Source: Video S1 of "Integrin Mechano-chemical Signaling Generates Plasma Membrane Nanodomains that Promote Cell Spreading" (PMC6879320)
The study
The authors use fluorescence microscopy of living cultured cells to ask whether integrin receptors binding their ligands affect the nanoscale organisation of GPI-anchored proteins, which are lipid-anchored in the outer leaflet of the plasma membrane.

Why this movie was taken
It follows one Chinese hamster ovary (CHO) cell stably expressing GFP-GPI after it is put, from suspension, on fibronectin-coated glass at 37°C. Cells were serum-starved with cycloheximide beforehand to remove internal GFP-GPI pools. Imaging is polarised TIRF, showing only membrane close to the glass. Left: total GFP-GPI intensity (grey). Right: emission anisotropy, colour scale 0.1 (blue) to 0.26 (red). Low anisotropy (blue) reports energy transfer between close GFPs, meaning more nanoclustering; high (red) means less. Faint signal beyond one side of the cell is a scattering artefact; it and some high-anisotropy edge pixels should not be over-read. Printed clock in min:s, 00:00 to 08:30, about 15 s per frame. Scale bar 10 µm.

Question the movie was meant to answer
How do the cell's contact area and GFP-GPI anisotropy each change over time on fibronectin, and how do the two relate in time?

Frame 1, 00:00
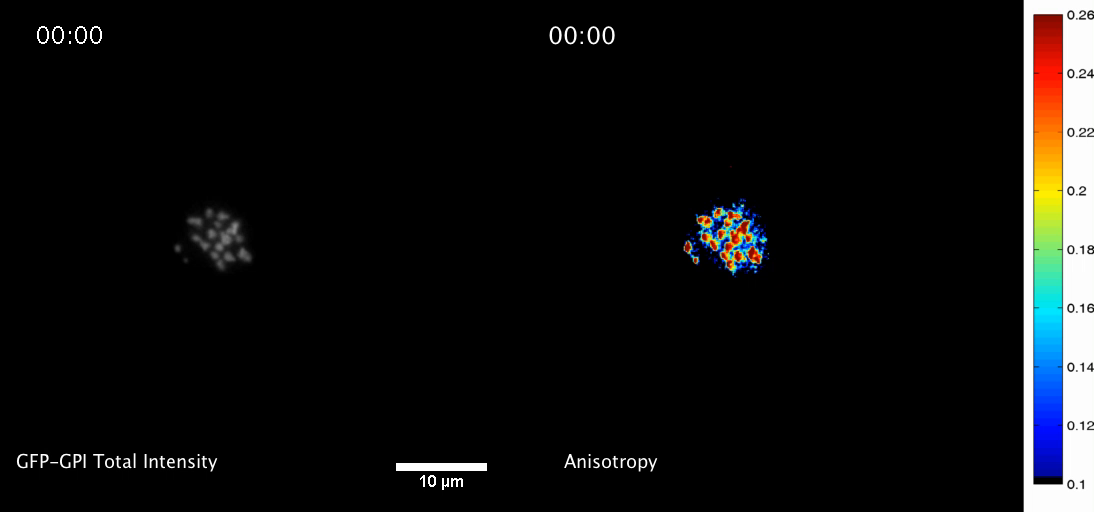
The CHO cell has only just landed and touches fibronectin through scattered points rather than a continuous adhesion. GFP-GPI, held in the outer leaflet by its lipid anchor, lights up in about twenty separate spots, each roughly a micrometre wide, within a footprint about 8 µm across. These are probably tips of microvilli or ruffles that a rounded, suspended cell keeps as spare membrane; the membrane between them is still too far from the glass to be excited well.

Integrins in this membrane, probably α5β1 among others, bind fibronectin outside and connect through talin to actin inside. GFP-GPI has no cytoplasmic part, yet work in CHO and other cells shows that class I myosins on actin beside the membrane, rather than myosin II, gather GPI-anchored proteins into nanoclusters by coupling to inner-leaflet phosphatidylserine (PMC13564907). The experiment asks whether integrin engagement changes that clustering as the cell spreads.

At the contact spots anisotropy is high, mostly about 0.22 to 0.26, so neighbouring GFPs transfer little energy and GFP-GPI is weakly nanoclustered there. The spots are therefore local concentrations of membrane near the glass, not nanoclusters, which are far below optical resolution. Low values between them come from very dim signal and are weak evidence of clustering. This is the baseline: small contact, little clustering.

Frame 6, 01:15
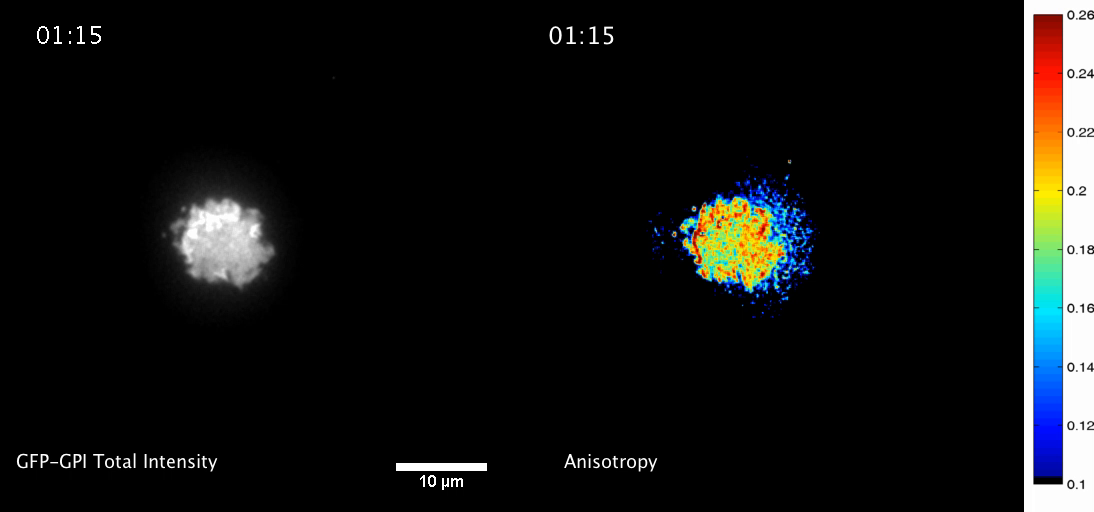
The cell turns its scattered footholds into one nearly continuous adhesion, and GFP-GPI starts to become more nanoclustered as this happens. Contact spots multiply and join during the first 30 to 45 s, then the footprint fills in and its lobed margin widens to about 10 to 11 µm. With synthesis blocked, the steep rise in GFP-GPI signal mostly reflects existing membrane being drawn close to the glass, probably as integrins bind more fibronectin. From 00:45 very bright, curled patches gather near the margin; they are probably folded or ruffled membrane stacked beside the glass, a reserve not yet spread out.

Anisotropy stays high, at about 0.20 to 0.21, while the spots merge, then falls across the interior to about 0.19 to 0.20 by 01:15. Small outlying contacts and parts of the rim stay nearer 0.20 to 0.21, but some of that rim coincides with the bright folds, so it does not simply mark the newest contact. Folded membrane is therefore bright without being more clustered. Integrin signalling to cortical actin, probably through Src-family kinases and RhoA, could produce the interior fall, but the movie cannot show that pathway, and flattening membrane may contribute to it.

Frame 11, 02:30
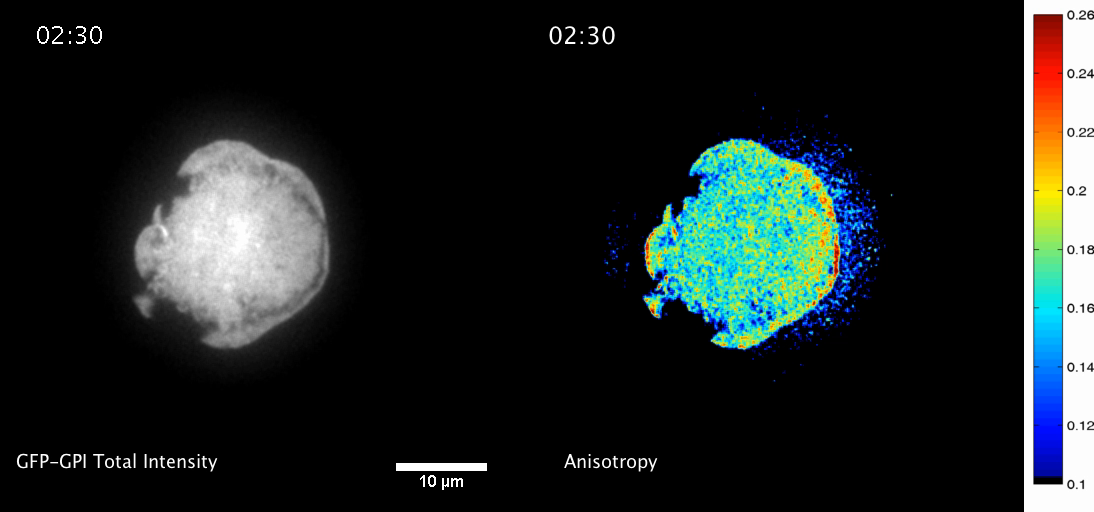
The cell switches from consolidating its first adhesion to fast spreading, and GFP-GPI becomes more nanoclustered across almost the whole contact. Until 01:45 the footprint grows by about 60%, with the first small flaps pushing out from 01:30, and interior anisotropy is already slipping to about 0.18. Then broad, thin sheets sweep out, enclosing gaps at 02:00 that mostly fill by 02:15. The bright folds along the old margin disappear over the same 30 s, so the sheets probably draw on that folded membrane. By 02:30 the contact spans about 21 to 23 µm, roughly four and a half times its area at 01:15, with a smooth advancing arc on one flank and a notched margin opposite. The sheets are probably lamellipodia driven by Rac and Arp2/3, with new integrin–fibronectin bonds holding each advance.

Interior anisotropy falls to about 0.17. A narrow strip at the edge of the advancing arc, well under a micrometre wide, stays near 0.20 to 0.21, but this arc lies on the scattering side. The new sheets on the other flanks already read about 0.17, like the interior, apart from edge pixels. Clustering thus rises through old and new contact together, and a delay behind new contact is at most local. The drop continues after the centre is already continuous, so membrane flattening alone is a less likely explanation.

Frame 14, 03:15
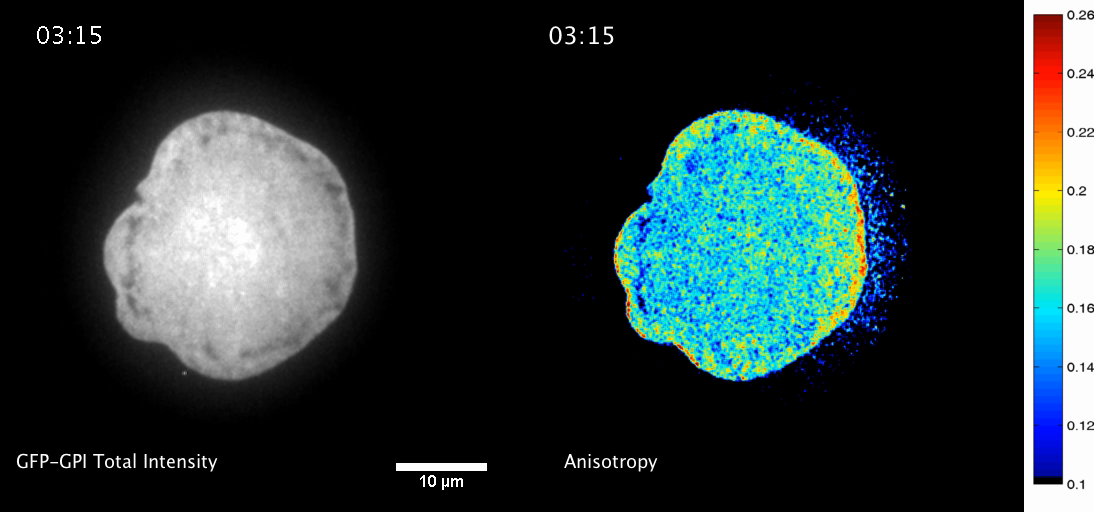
The cell spreads outward on every side and seals its contact with fibronectin, while GFP-GPI clustering deepens more slowly than before. Each flank advances about 3 to 3.5 µm in 45 s (4 to 5 µm/min). The footprint reaches about 28 by 30 µm, some 1.8 times its area at 02:30, and area grows faster here than in the previous interval. On the ragged flank, the outlying contact joins the main body by 03:00, the gap trapped behind it closes by 03:15, and a remaining bright membrane fold flattens out. Protrusions thus probably touch down ahead of the cell, bind through integrins, and the membrane behind them settles onto the glass. Dim patches just inside the margin are probably membrane still arched above it, so their low anisotropy is weak evidence of clustering.

Interior anisotropy eases from about 0.17 to 0.16, roughly half the earlier rate, although spreading is at its fastest so far. The high-anisotropy band on the scattering-side arc, about 1 µm wide at 03:00, moves outward with the edge, and membrane left behind it drops towards interior values within about 30 to 45 s. On the other flanks new contact starts within about 0.015 of the interior. A short delay in organising clusters under the new edge is thus possible, but only the optically doubtful side shows it strongly.

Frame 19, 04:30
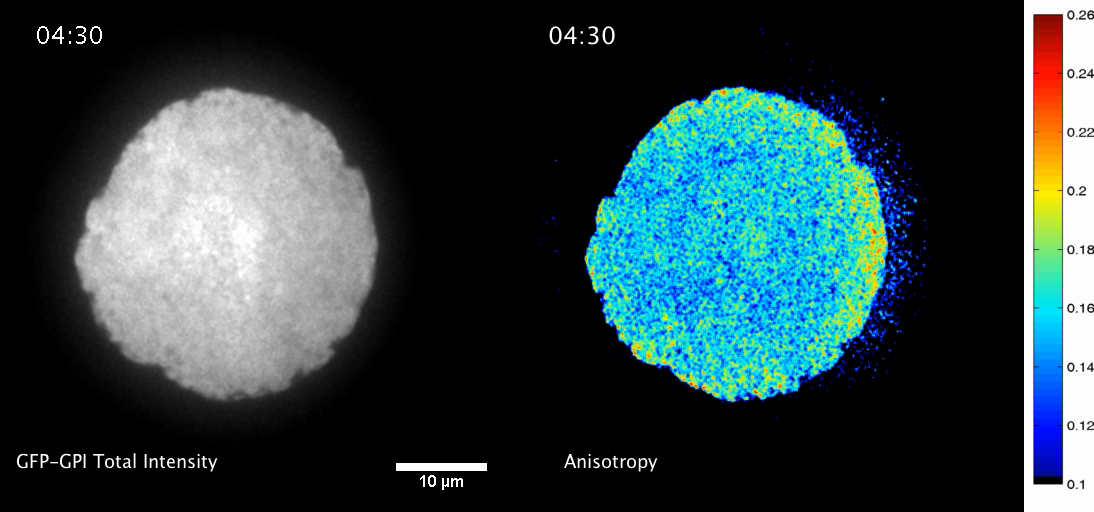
The cell is slowing from fast spreading towards a settled, nearly round contact, while GFP-GPI nanoclustering levels off. Flanks gain about 2 to 3 µm in 75 s, slowing to about 1 µm/min after 04:00, and bring the footprint to about 34 µm and 1.4 times its 03:15 area. The formerly ragged flank gains most. Its dim submarginal patches mostly fill by about 04:00, supporting the idea that arched membrane settled onto the glass, and its remaining concavity flattens by about 04:30. The margin meanwhile turns scalloped, as if protrusion now stalls in some places and continues in others. Spreading fibroblasts show similar mixed edge motion once myosin contraction sets in (PMC2581916); that is only a guess here.

Interior anisotropy slips to about 0.155 by 04:00 and then holds, and the peripheral band softens to about 0.17 to 0.19. The formerly ragged flank advances further yet keeps little such band, so contact age alone does not explain the earlier edge pattern; the band lies on the scattering side, where an optical contribution is possible.

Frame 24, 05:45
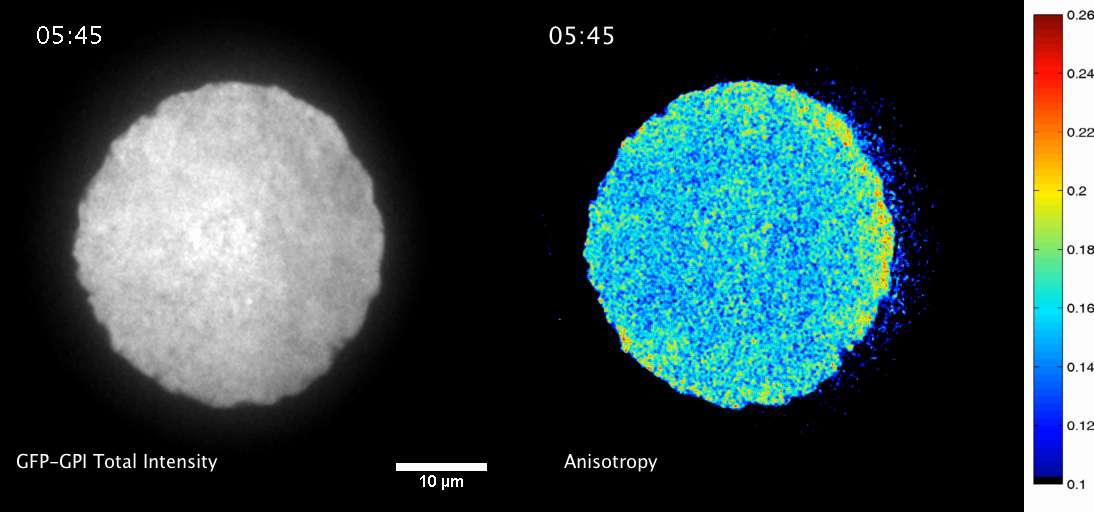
The cell has nearly stopped enlarging its adhesion and is mainly evening out its margin, while GFP-GPI nanoclustering stays on a plateau. Most flanks advance about 1 µm or less in 75 s, well below the earlier 2 µm/min. The larger indentations on either side shrink by about 05:30, leaving a rounder contact of about 34 by 36 µm, about a tenth larger in area. Protrusion thus continues locally where the edge had lagged, perhaps because membrane reserve, tension or contractility now limits the rest.

Interior anisotropy stays near 0.155 to 0.16. It creeps up by less than 0.005 until 05:30 and returns within one frame, too small and abrupt to count as a loss of clusters. Its main fall came before and during early fast spreading, and it levelled off while area was still growing, so clustering does not simply scale with area.

The band near 0.18 to 0.19 on the scattering side persists although that edge moves under 1 µm. New contact alone is therefore a poor explanation for it; an optical contribution or a distinct peripheral cortex could produce it.

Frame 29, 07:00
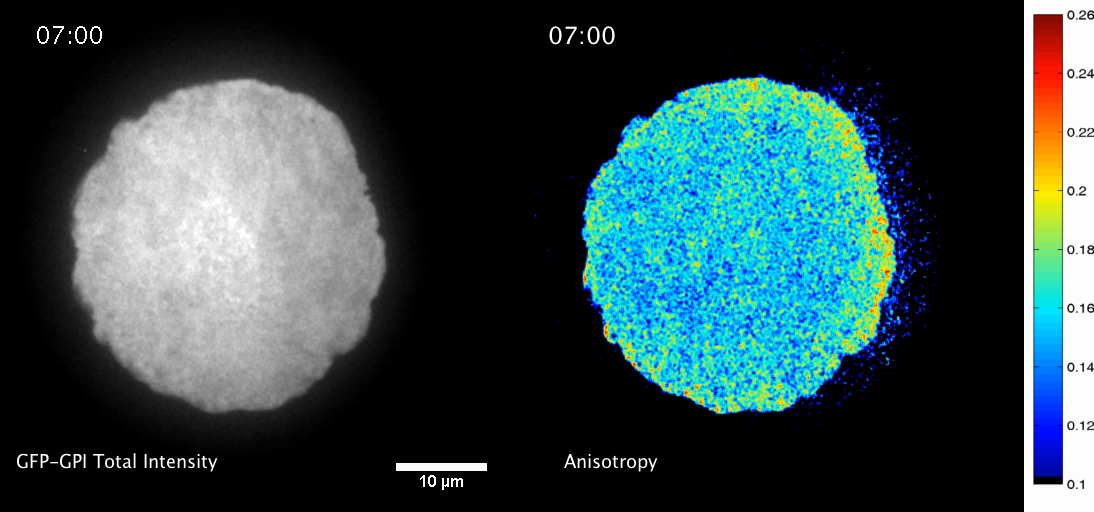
The cell now holds its adhesion near a steady size, with protrusion and retraction close to balance along the margin, while GFP-GPI nanoclustering stays on its plateau. The contact measures about 34 to 35 by 37 µm, only about 5% larger, because most flanks creep out by about 0.5 µm. Elsewhere the edge stalls or pulls back slightly, and the margin becomes less round: small dents on one shoulder, under 1 µm deep, fill and re-form nearby between 06:00 and 07:00. Myosin pulling on the edge where integrin adhesions are weak could produce this.

Interior anisotropy remains about 0.15 to 0.16. Clustering is thus maintained without further spreading, probably through continued turnover of actin beneath the membrane. Photobleaching would weaken energy transfer and raise anisotropy; central signal dims by only about 3% and anisotropy does not rise clearly, so bleaching has little effect here.

A fainter rim, about 0.165 to 0.17, also lies away from the scattering side, so scattering probably does not explain all of the peripheral difference.

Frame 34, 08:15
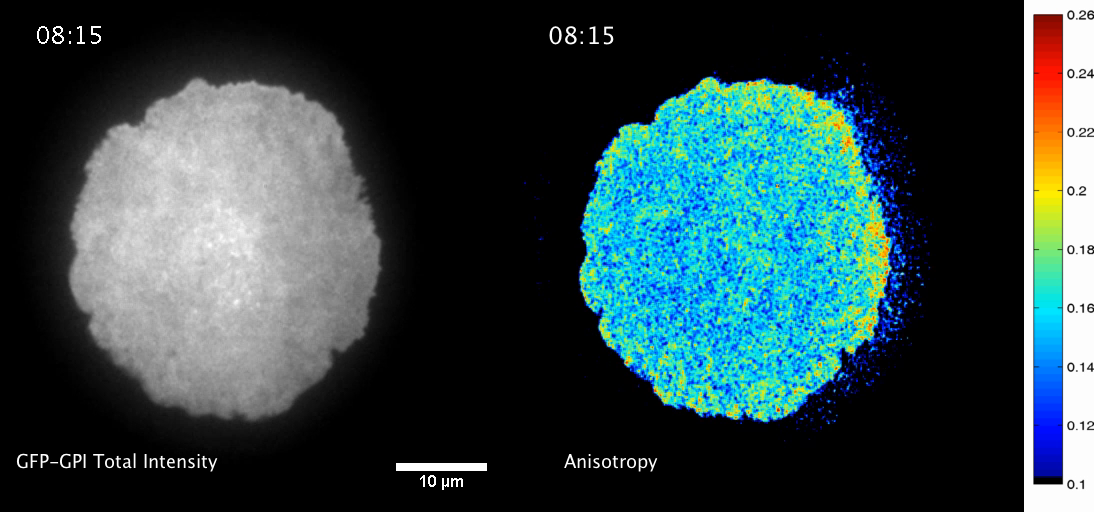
The cell keeps its contact area nearly constant while its margin breaks into small lobes that advance and retreat separately, and GFP-GPI nanoclustering stays on its plateau. The footprint is still about 34 by 37 µm: one flank gains roughly 0.5 µm, while the scattering side pulls back slightly. The shoulder indentation deepens into a clear notch by 08:00, and other notches sharpen between lobes, some changing shape within 15 s. Such scalloping probably reflects local actin protrusion and myosin-driven retraction between better-anchored integrin sites, though neither adhesions nor actin are labelled.

Interior anisotropy remains near 0.155 to 0.16, with a brief high of 0.16 at 07:45, and the notches bring no inward change, so local edge movement does not visibly disturb established clustering. A few GFP-GPI spots near the centre stand out most at 07:30 to 07:45. Similar, weaker spots have been visible there since about 04:00, and the brightest keeps nearly the same place. They show no lower anisotropy than their surroundings; they may be membrane folds or endocytic structures.

Overall, clustering rises early in spreading, plateaus before area does, and persists once area stabilises. This timing fits an integrin-triggered response but cannot alone prove cause.

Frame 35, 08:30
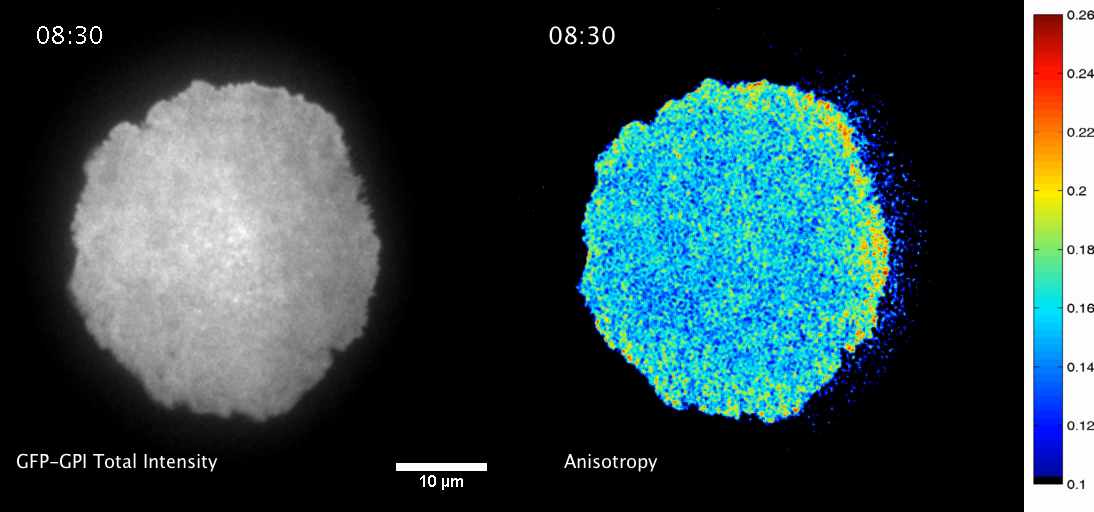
The cell stays in its settled state: its contact with fibronectin remains about 34 by 37 µm, and interior GFP-GPI anisotropy stays near 0.15 to 0.16, so nanoclustering neither deepens nor relaxes. Only the margin remodels. On the flank opposite the scattering side, one rounded lobe narrows to a small point as the edge beside it draws in by a fraction of a micrometre, while the shoulder notch persists; contact area falls by about 1%. This probably reflects local retraction between anchored sites. The central GFP-GPI spots look a little fainter, but the brightest keeps its place, which favours a persistent or recurring structure; a slight focus change could account for the dimming.

Over the whole movie, anisotropy falls mostly in the first 2.5 min and is flat from about 04:00, whereas area reaches about 95% of its maximum only by 05:45. Clustering therefore accompanies early adhesion and is then maintained. Showing that integrin binding causes it would require comparison with cells on a non-integrin surface or with integrins blocked.

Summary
GFP-GPI lies in the outer leaflet, so integrins could influence its clustering only indirectly, probably through actin beneath the membrane. In CHO cells class I myosins, rather than myosin II, make this link through inner-leaflet phosphatidylserine (PMC13564907). At 00:00 the CHO cell touches fibronectin through about twenty spots in an 8 µm footprint, where anisotropy of 0.22 to 0.26 reports little nanoclustering. By 01:15 the spots have joined into one adhesion, with bright membrane folds along its margin, and interior anisotropy has fallen to about 0.19 to 0.20. Fast spreading, probably driven by branched actin and held by integrin bonds, takes the contact to 21 to 23 µm by 02:30, as the folds disappear, and to about 34 µm by 04:30. Interior anisotropy reaches 0.17, then 0.155, while the rim stays somewhat higher. From about 05:45 area grows only slightly, and by 08:30 the contact measures about 34 by 37 µm. The margin then remodels in small lobes, while nanoclustering is maintained. Neither integrins nor actin are labelled, so their roles are inferred.

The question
Contact area rises throughout early spreading, fastest from about 01:45 to 03:15, and reaches about 95% of its maximum by 05:45. GFP-GPI anisotropy moves the opposite way but finishes sooner. It falls mostly between the first contacts (00:00) and 02:30, when the cell has covered only about a third of its final area, then slips by a further 0.015 until about 04:00 and stays flat, within about 0.005, to 08:30. Nanoclustering thus increases early in adhesion and persists, rather than tracking area.

The movie answers the timing clearly at the level of trends, although the starting value comes from small, dim contacts. It answers causation only partly: one cell, without an integrin-blocked or non-integrin control, cannot show that ligand binding is responsible. In another movie of this study, a cell mutant for the GPI-anchor processing genes PGAP2 and PGAP3 covers less than a tenth of the wild-type cell's area at 05:45, and a rescued cell covers over half. Proper GPI anchors thus seem to aid spreading, but with one cell per genotype and no anisotropy shown, this does not test what integrins do to clustering.

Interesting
1. The cell keeps less clustered GFP-GPI at its rim, even after spreading stops. Peripheral actin may organise clusters poorly. I am moderately sure of the weak rim (about 0.165 to 0.17) away from the scattering side, but not of the stronger band (about 0.18). During fast spreading the new sheets on the other flanks soon match the interior, so newness alone is not the cause. Rotating the sample and inhibiting Arp2/3 or formins would separate optics from cortex.

2. GFP-GPI signal is brighter centrally from about 02:15, by some 40% at first and 15% later, but interior anisotropy shows no matching central minimum. The bright marginal folds at 01:15 to 02:00 also read no lower than membrane beside them. Clustering may be set actively rather than by protein density, as other work on GPI-anchored proteins suggests. Confidence is low to moderate, because closeness to the glass, stacked membrane and a straight, probably optical, step in brightness across the cell also alter signal. Graded bleaching and a separate membrane-distance marker would test this.

3. The margin changes from broad, smooth sheets (02:30) to a scalloped edge (04:30) and separate notches (08:30), while interior clustering barely changes after about 04:00. Myosin contraction may start opposing protrusion, as in late fibroblast spreading (PMC2581916). I am confident of the shape change, less so of its cause. Imaging myosin and paxillin, with and without blebbistatin, would test it.

